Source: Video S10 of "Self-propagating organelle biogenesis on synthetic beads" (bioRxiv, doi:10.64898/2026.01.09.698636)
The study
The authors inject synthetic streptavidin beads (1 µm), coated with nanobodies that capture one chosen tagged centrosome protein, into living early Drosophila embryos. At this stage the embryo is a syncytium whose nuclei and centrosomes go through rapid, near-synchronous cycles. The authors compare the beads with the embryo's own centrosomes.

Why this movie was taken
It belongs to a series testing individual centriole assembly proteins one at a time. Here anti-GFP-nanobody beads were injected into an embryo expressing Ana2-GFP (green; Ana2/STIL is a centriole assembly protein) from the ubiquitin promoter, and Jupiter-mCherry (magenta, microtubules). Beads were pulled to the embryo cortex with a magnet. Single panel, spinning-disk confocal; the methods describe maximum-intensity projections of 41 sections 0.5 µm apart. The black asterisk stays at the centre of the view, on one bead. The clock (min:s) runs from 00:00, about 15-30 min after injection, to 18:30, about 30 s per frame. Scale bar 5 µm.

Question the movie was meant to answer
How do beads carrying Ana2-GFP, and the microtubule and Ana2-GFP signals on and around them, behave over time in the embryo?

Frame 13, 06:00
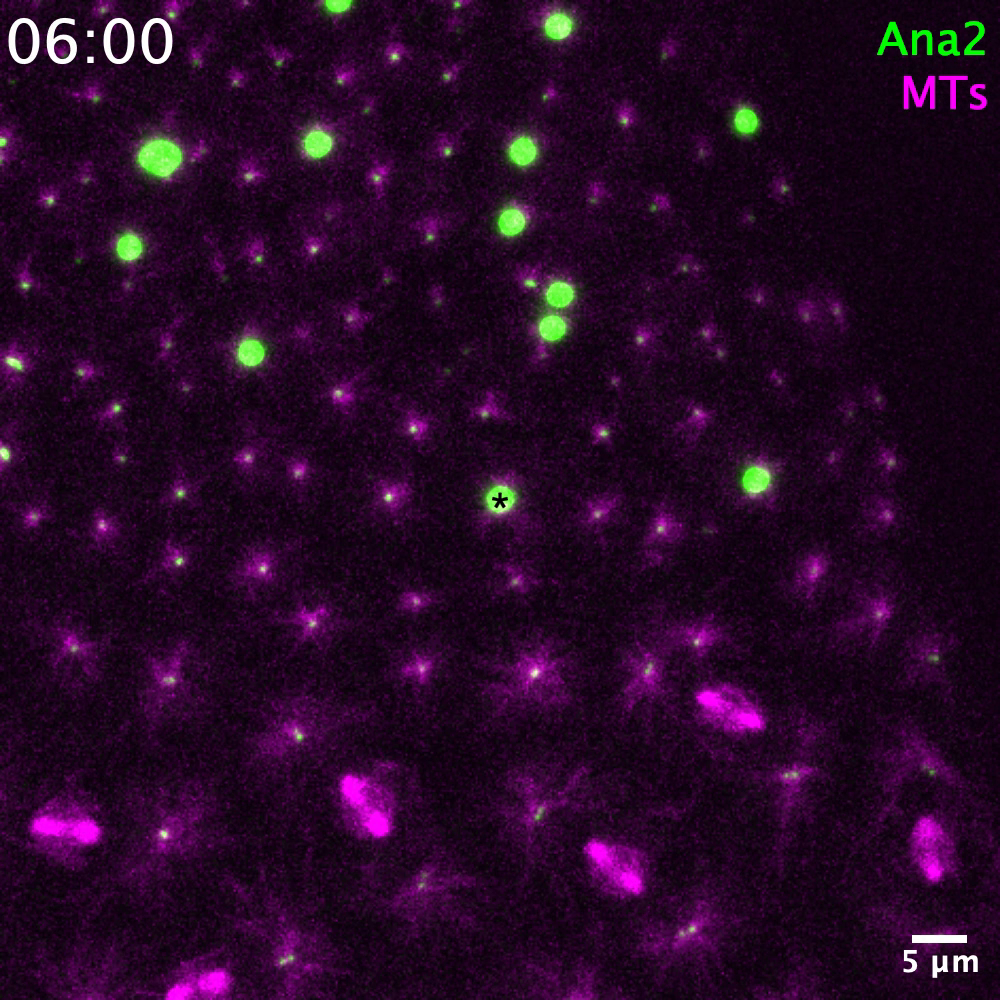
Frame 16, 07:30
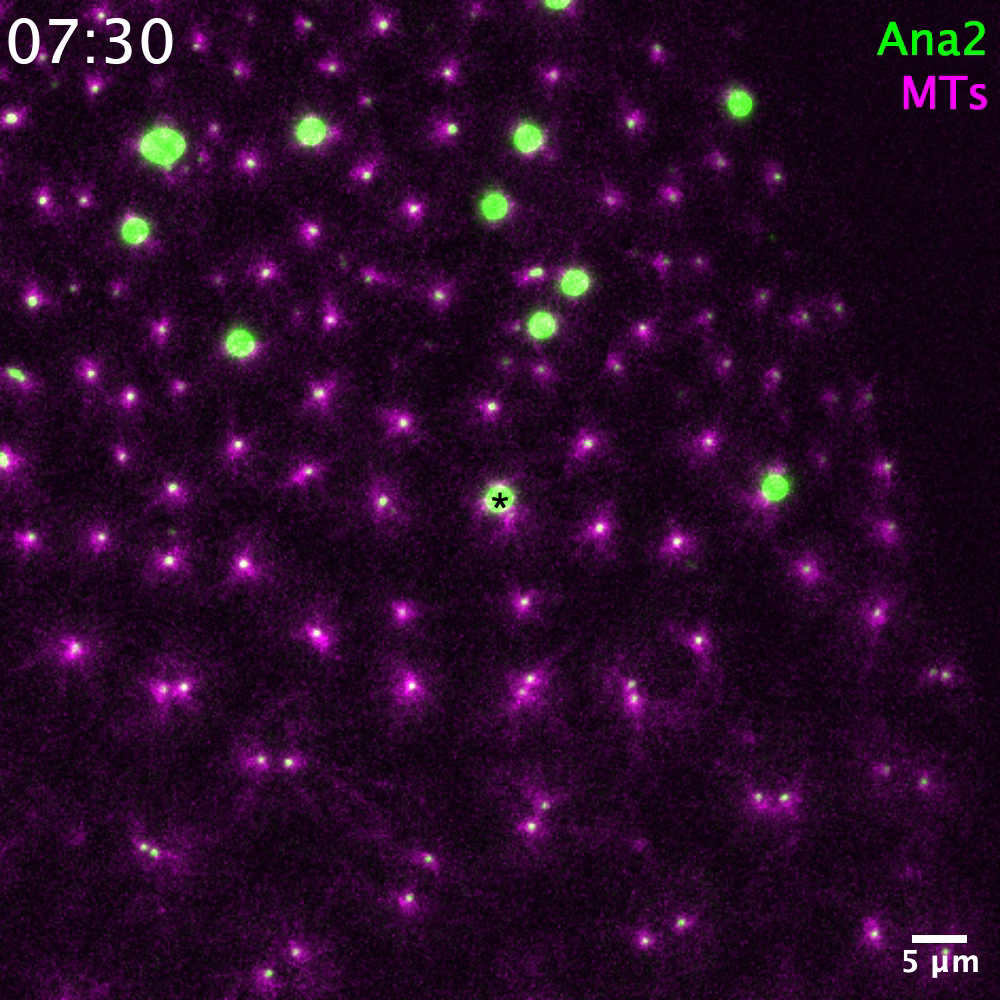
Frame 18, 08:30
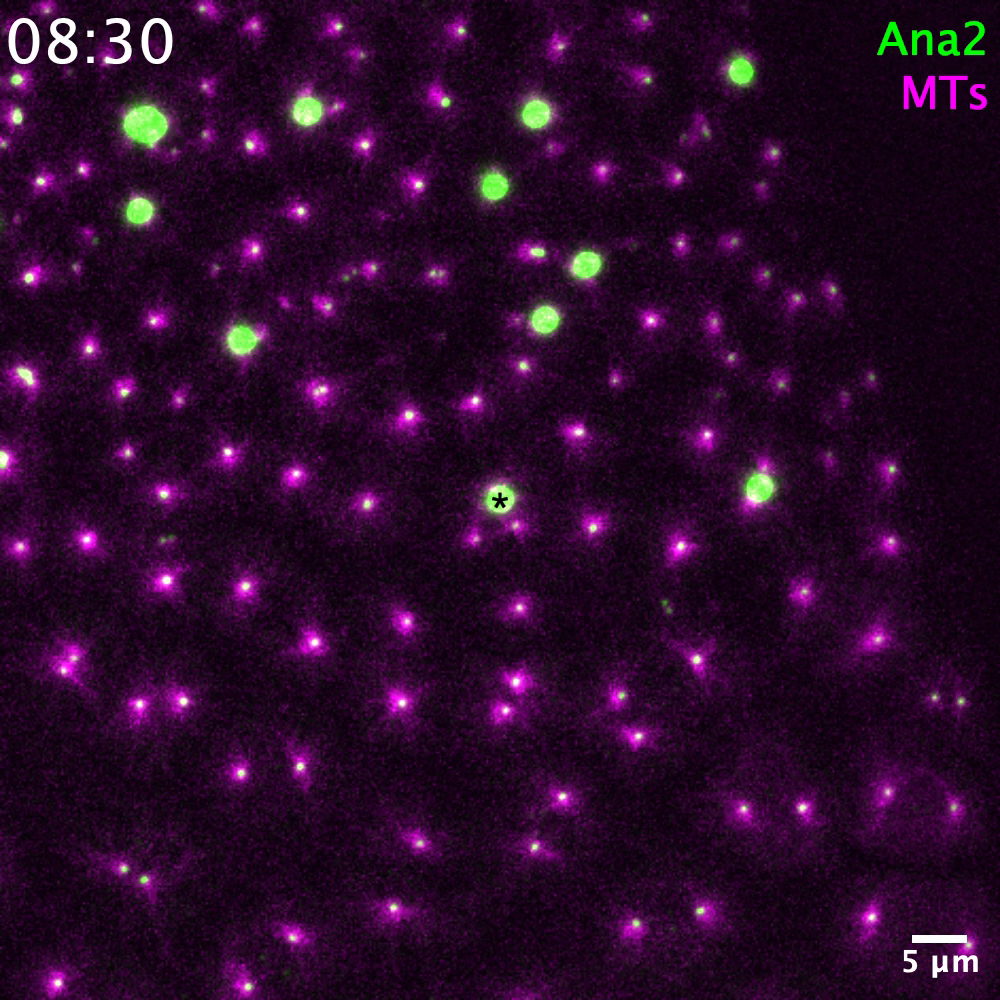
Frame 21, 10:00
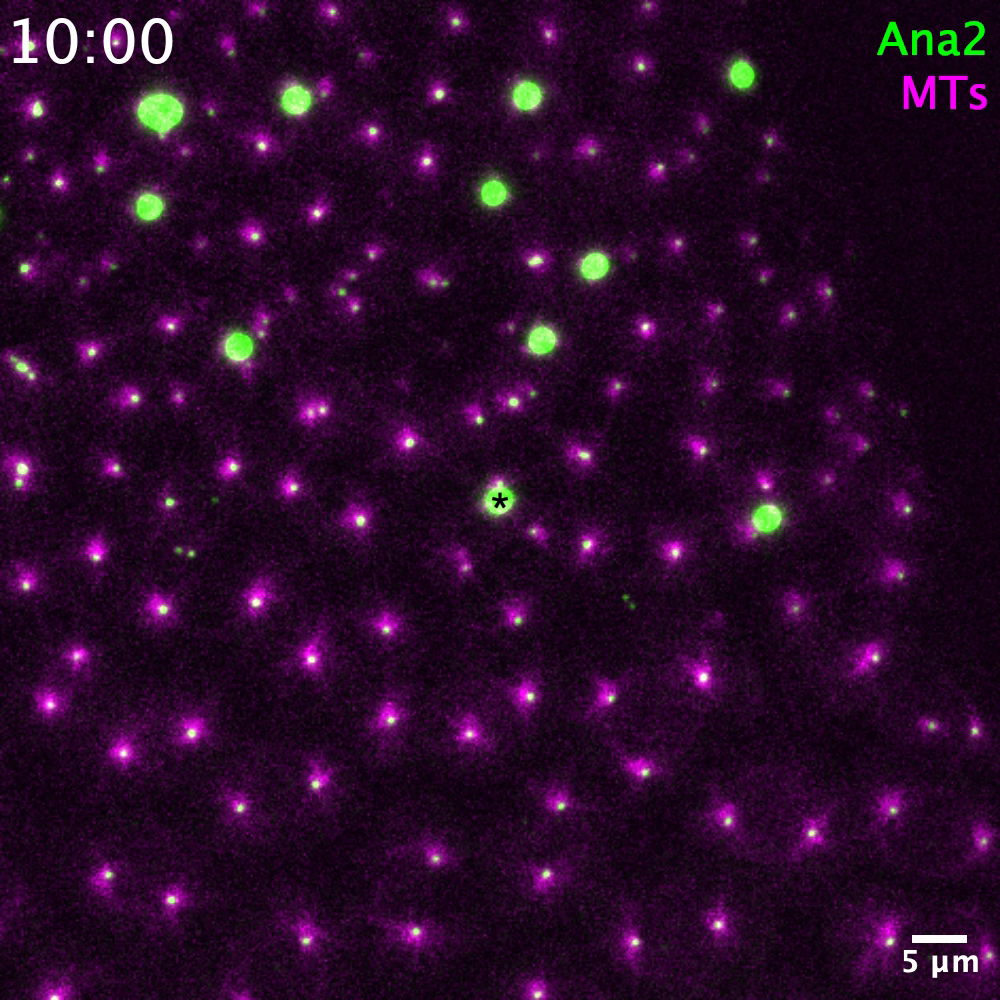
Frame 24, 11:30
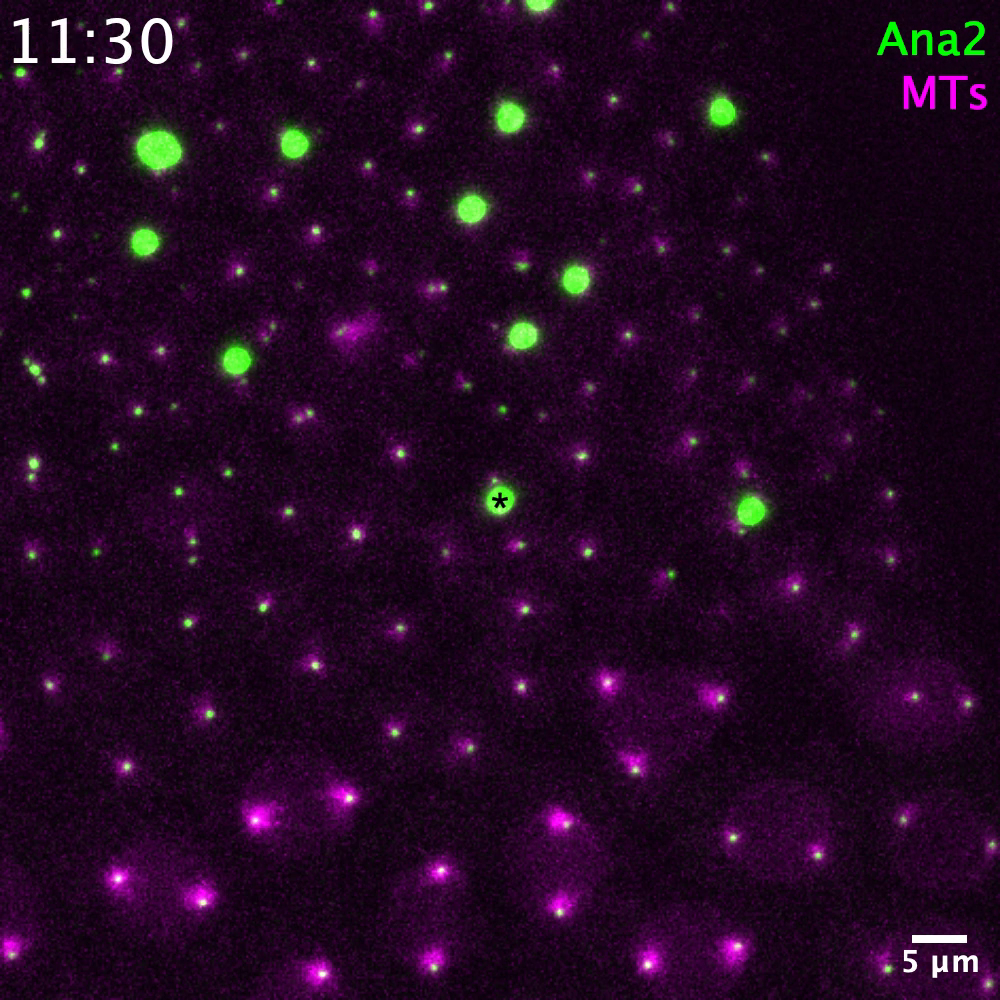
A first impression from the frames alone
A bead emits two asters as a pair, in the same window in which sister centrosomes disengage and separate. Seen: the reference bead's Jupiter halo becomes strong and lopsided at 07:00-07:30. Two small asters stand off it at 08:00-08:30 and then move apart (about 4 to 7.5 µm by 10:00) while nuclear sister centrosomes do the same. A further patch appears on the opposite edge. Several beads show Ana2 foci with asters at their edges again after the second mitosis (16:30-18:00). Inference: release may be licensed by the step that disengages centrioles at mitotic exit (low Cdk1, separase/Polo-type activity), so the bead would act like a mother centriole shedding daughters. The alternative is a trapped centrosome that duplicates against the bead and then leaves.

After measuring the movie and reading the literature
Beads shed centrosome-like particles after mitosis, as published
Protein-coated beads in a fly embryo release small microtubule asters in the minutes after mitosis, roughly when the embryo's own centrosome pairs move apart; the source paper already reports this, and the movie does not test whether one common switch drives both.

The tests that the reader's licensing idea needs are missing: arresting the cycle, perturbing separase or Cdk1, and tracking in 3-D. None can be run on this projection. My automated release count did not support clustered timing (4 of 11 in the post-exit windows), but it also missed the obvious release, so it settles nothing. Rim foci never exceed the density at random sites.

The event itself is real. Real centrioles separate from their daughters as the embryo leaves mitosis. The reference bead is nearly bare of microtubules in mitosis; its halo grows at exit and is lopsided by frame 16. An Ana2 focus is seen on the rim at 07:00, and by 08:00 two asters stand off the bead about 80 degrees apart. They separate from about 3.2 to 7.2 µm by 10:00 (arithmetic). No clear focus arrives beforehand, though depth is hidden.

Scoring nine bead objects by eye through the whole movie, unblinded, I find clear release in 4 of 9 after the first mitosis and 6 of 9 after the second, and none clear during mitosis. Seven of nine release at least once. So the window after mitosis is supported in this one embryo. 'As a pair' is not general: two foci stand off together in 2 of 9. Nuclear sisters resolve at 05:30, about 2.5 minutes before the reference asters stand off, and beads are staggered. One focus on the reference bead stays attached through the next mitosis before drawing away on a stalk; the aster then seen may not be the same object. These points argue against a single sharp trigger. Aster growth pushing particles off remains a live alternative.

Elsewhere, S13 shows three particles leaving one bead after anaphase, though not at its previous exit, and S4 shows release after mitosis. S11 and S12 show asters at beads but were not timed. Plk4-depleted S15 shows none.

The paper already reports the main result. Figure 3B and legends S4 to S6 place separation of CLiPs at or after the end of mitosis, Figure 5 traces them to Plk4 and Sas-6 dots, Figure S7 counts up to four per bead, and the S20 legend compares release with disengagement. Figures S11 and S12 add Ana2-bead recruitment but no timing. The separase idea has a published counterpart in centriole release from deuterosomes (PMC6220262). Seen: release after mitosis. Untested: its cause.

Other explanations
1. A trapped centrosome that duplicates against the bead, about 6%: depth is lost in projection and asters are dense; against it, no approaching focus, rim origin at two sites on the reference bead, and the paper's Plk4 controls. 2. Particles are pushed off by aster growth at mitotic exit, so force sets the timing, about 35% as a contributor and compatible with the main reading. For: bead halo and asters grow in the same frames. Against, in part: Asl delta 738-851 beads make CLiPs without organising PCM or microtubules, per the paper. 3. Chance neighbours, about 3% for the reference bead; for the population the rim count alone cannot exclude it, because it never exceeds the random-site value. 4. Saturation or display artefact, about 1%: bead cores saturate, but released foci carry both colours and are followed for minutes.

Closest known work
Source preprint 10.64898/2026.01.09.698636 (opened): same phenomenon, same movie, same end-of-mitosis timing. PMC6220262 (opened by keyword passages): centriole release from deuterosomes needs CDC20B, and separase overexpression rescues it, explicitly likened to mitotic disengagement; same idea of a non-centriolar platform using the disengagement step, but vertebrate multiciliated cells and with a functional test. Abstracts only, not opened: PMC4918730 (Cdk1 and Sas-4 conversion in flies), PMC4046630 (Asterless licensing), PMC7327525 (Plk4 oscillation), PMC4682042 (PLK1 and separase at pericentrin). Left as new: only rough per-bead release timing and foci that stay attached into the next cycle.

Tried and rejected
Automated emission count: 4 of 11 in the post-exit windows, dominated by rim noise, and it missed the visible reference-bead release, so not used. First bead tracking lost beads and followed clock text; repaired in a check. Rim counts against random sites show a step only at the first exit and no excess. Central crops of S4 and S15 missed the marked beads; full frames used instead. Not done: blinded scoring, randomised release times, 3-D tracking (only projections are available), cell cycle arrest, separase or Cdk1 perturbation.

